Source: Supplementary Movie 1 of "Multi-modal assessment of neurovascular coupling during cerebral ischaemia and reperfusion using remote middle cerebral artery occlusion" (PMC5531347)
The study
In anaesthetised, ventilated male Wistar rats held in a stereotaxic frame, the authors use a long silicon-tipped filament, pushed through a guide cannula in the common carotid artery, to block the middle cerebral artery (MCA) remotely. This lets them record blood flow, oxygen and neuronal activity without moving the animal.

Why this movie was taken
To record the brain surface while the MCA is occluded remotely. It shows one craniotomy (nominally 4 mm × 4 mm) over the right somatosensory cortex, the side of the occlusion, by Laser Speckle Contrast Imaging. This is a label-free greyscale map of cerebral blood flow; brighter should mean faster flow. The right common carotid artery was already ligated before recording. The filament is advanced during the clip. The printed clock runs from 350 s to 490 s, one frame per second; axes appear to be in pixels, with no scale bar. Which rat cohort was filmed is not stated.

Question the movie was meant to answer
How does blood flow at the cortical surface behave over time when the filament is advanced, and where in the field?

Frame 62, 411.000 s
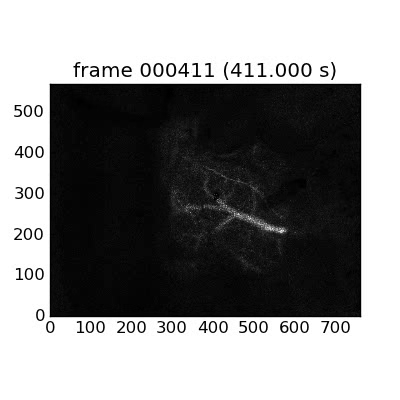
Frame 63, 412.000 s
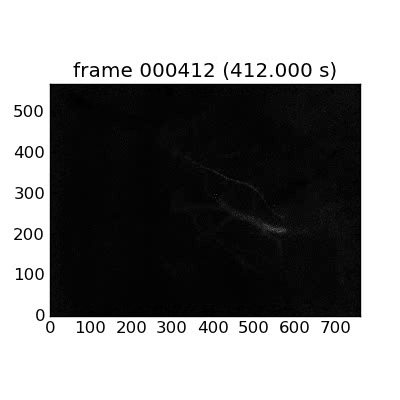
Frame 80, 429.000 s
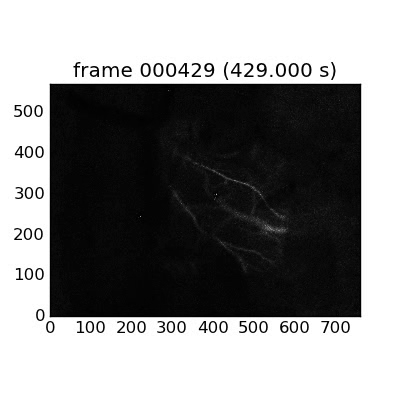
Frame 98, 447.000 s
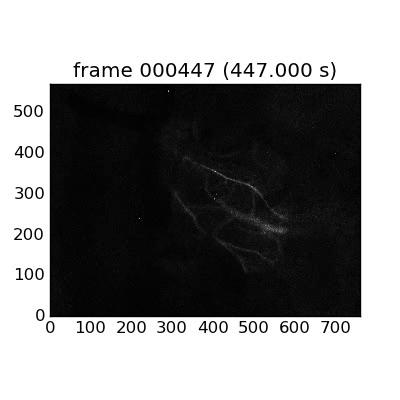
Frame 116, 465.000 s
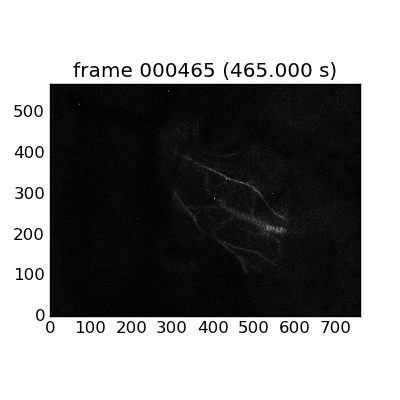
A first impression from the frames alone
An arterial segment with little visible flow becomes a clear channel within about a second of the collapse. Frames: before 411 s the slender vessel fades out past its last side vessel. At 412 s, while nearly everything else goes dark, it is traceable through a curved continuation to the window edge, and it stays strong there to 490 s. Established: ACA-MCA pial anastomoses sit near a pressure balance and can carry reversed flow once MCA pressure falls. Inference: this segment held the balance point between two arterial territories, and losing MCA pressure released flow through it. Onset within about a second favours a passive pressure switch over smooth-muscle dilation, with any dilation adding later. Direction and vessel identity are not visible.

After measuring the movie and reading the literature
Quiet link between brain arteries switches on
In one filmed brain window of a rat, a barely flowing stretch of surface vessel became a clear channel over about 5 to 15 seconds after a main artery was blocked, and dimmed again over about 10 seconds when it was reopened, as expected of a known kind of natural bypass between arteries.

Blocking the MCA should starve its branches, but vessels that join its territory to a neighbour's can gain flow. The reader picked out one such segment, at the far end of the slender upper vessel. The event is real in 1 of 1 occlusion; the one-second timing is mostly not.

First, what went against the claim. Between 411 and 415 s the segment's background-subtracted signal is 6-8 grey levels, no higher than the 6.0±2.1 before, while its raw signal halves. It looks sudden because the bright tissue around it goes dark: relative contrast rises from 0.18 at 410 s to 0.68 at 412 s. The absolute rise passes baseline at 416-417 s and reaches about 20 by 420-421 s. The segment was faint before, not empty, and frames 63-66 carry compression blocks.

What stands is the later gain, 6.0 to 21.9, which holds under five ways of measuring the far part, raw signal included. Of 12 regions measured, 3 gain by more than one baseline SD, 1 is flat and 8 fall; two of the gaining regions are this vessel, the third is the far end of a lower one.

Movie 2 shows the same window, judged by vessel pattern, and gives the reverse test. The segment is bright under occlusion and falls to under half over about 10 s at reflow, although the tissue brightens. A dark wedge overlying it in Movie 1 is absent there. After reflow the vessel has a minimum between two brighter stretches, in a spot that conducts well under occlusion. I first read this as zero; other background choices leave up to 6 grey levels, so it is low, not proven still. It fits a balance point between two arterial inputs.

I judge a pial anastomosis about 85% likely. Flow direction, vessel identity, diameter and a second animal could not be tested; the ACA as donor is inferred. Pressure switching fits the immediate change in contrast, but the 5-15 s rise leaves inflow recovery and vessel tone open.

The source paper suggests collateral recruitment behind the average rebound, but the passages, Figs 1-4 and supplement examined show pooled flow and nothing about this vessel. The phenomenon is established: PMC7067739 shows low flow in rat ACA-MCA anastomoses before occlusion and enhanced, reversed flow immediately after, and PMC4770060 says they are apparent after but not before. What is left is a one-second record of on and off in one window. I score it low.

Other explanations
1. Unmasking only (flow unchanged, surround darkens). About 80% likely for the first 1-4 s, where absolute signal is flat; about 8% as the whole explanation. For it: raw core rises only 35 to 40-46, and speckle flow is not strictly additive over background. Against: the rise holds in raw core of the far part and under all estimators, while nearly all other vessels fall.
2. Dark wedge hid the segment before the block: about 3%. It overlaps only the proximal part; the far part and wedge-free Movie 2 give the same contrast.
3. Vein: about 4%. The trunk behaves like one (keeps 84% of its subtracted signal at 411 s, the left vessel about 12%). The slender vessel is narrow, and a vein is not expected to gain from arterial block; not labelled, so not excluded.
4. Fast dilation as the first cause: unnecessary for the immediate contrast change; possible contribution after 416 s; untestable here.
5. Drift or display rescaling: under 2%.

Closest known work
Nearest: PMC7067739 (opened at passages). LSCI and two-photon in rats, distal MCA occlusion: 'absent or low flow in distal ACA-MCA anastomoses before stroke' and enhanced flow immediately after, with reversed direction in line scans (11 young and 11 aged rats). Same: species, method, low-before/clear-after segment, explanation, with direction proven. Differs: distal ligation, imaging every 30 min, no reperfusion seen in the passages read.
PMC4770060 (opened at passages): proximal MCA occlusion, rats; 'anastomoses between distal ACA and MCA segments were apparent after MCAo but not during baseline imaging'. Cites Armitage 2010 JCBFM, not opened.
Abstract openings only: PMC7381676, PMC9232412, PMC12806518 and PMC11526934.
Left as new: a 1-s time course of onset, and of the fall in what is the same window on filament withdrawal, with a local minimum between brighter stretches. Not found in 8 searches of titles and abstracts.

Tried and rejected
One-second opening as an absolute rise: rejected. 'Zero-flow' null after reperfusion: weakened to a minimum, since residual is -0.1 to 6.3 depending on background and centring. A null in Movie 1 baseline: not used, because the minimum coincides with the wedge and a dip persists there after the block. Dilation from width: at resolution limit. Slow fall of the whole segment during baseline as an early sign: the far part shows no clear trend (5.8, 7.0, 6.6, 7.6, 6.2, 5.6). Movie 2 values for regions other than the segment: a check put Movie 1 paths on Movie 2 without registration and several miss their vessel (e.g. left vessel -4.4), so not used.

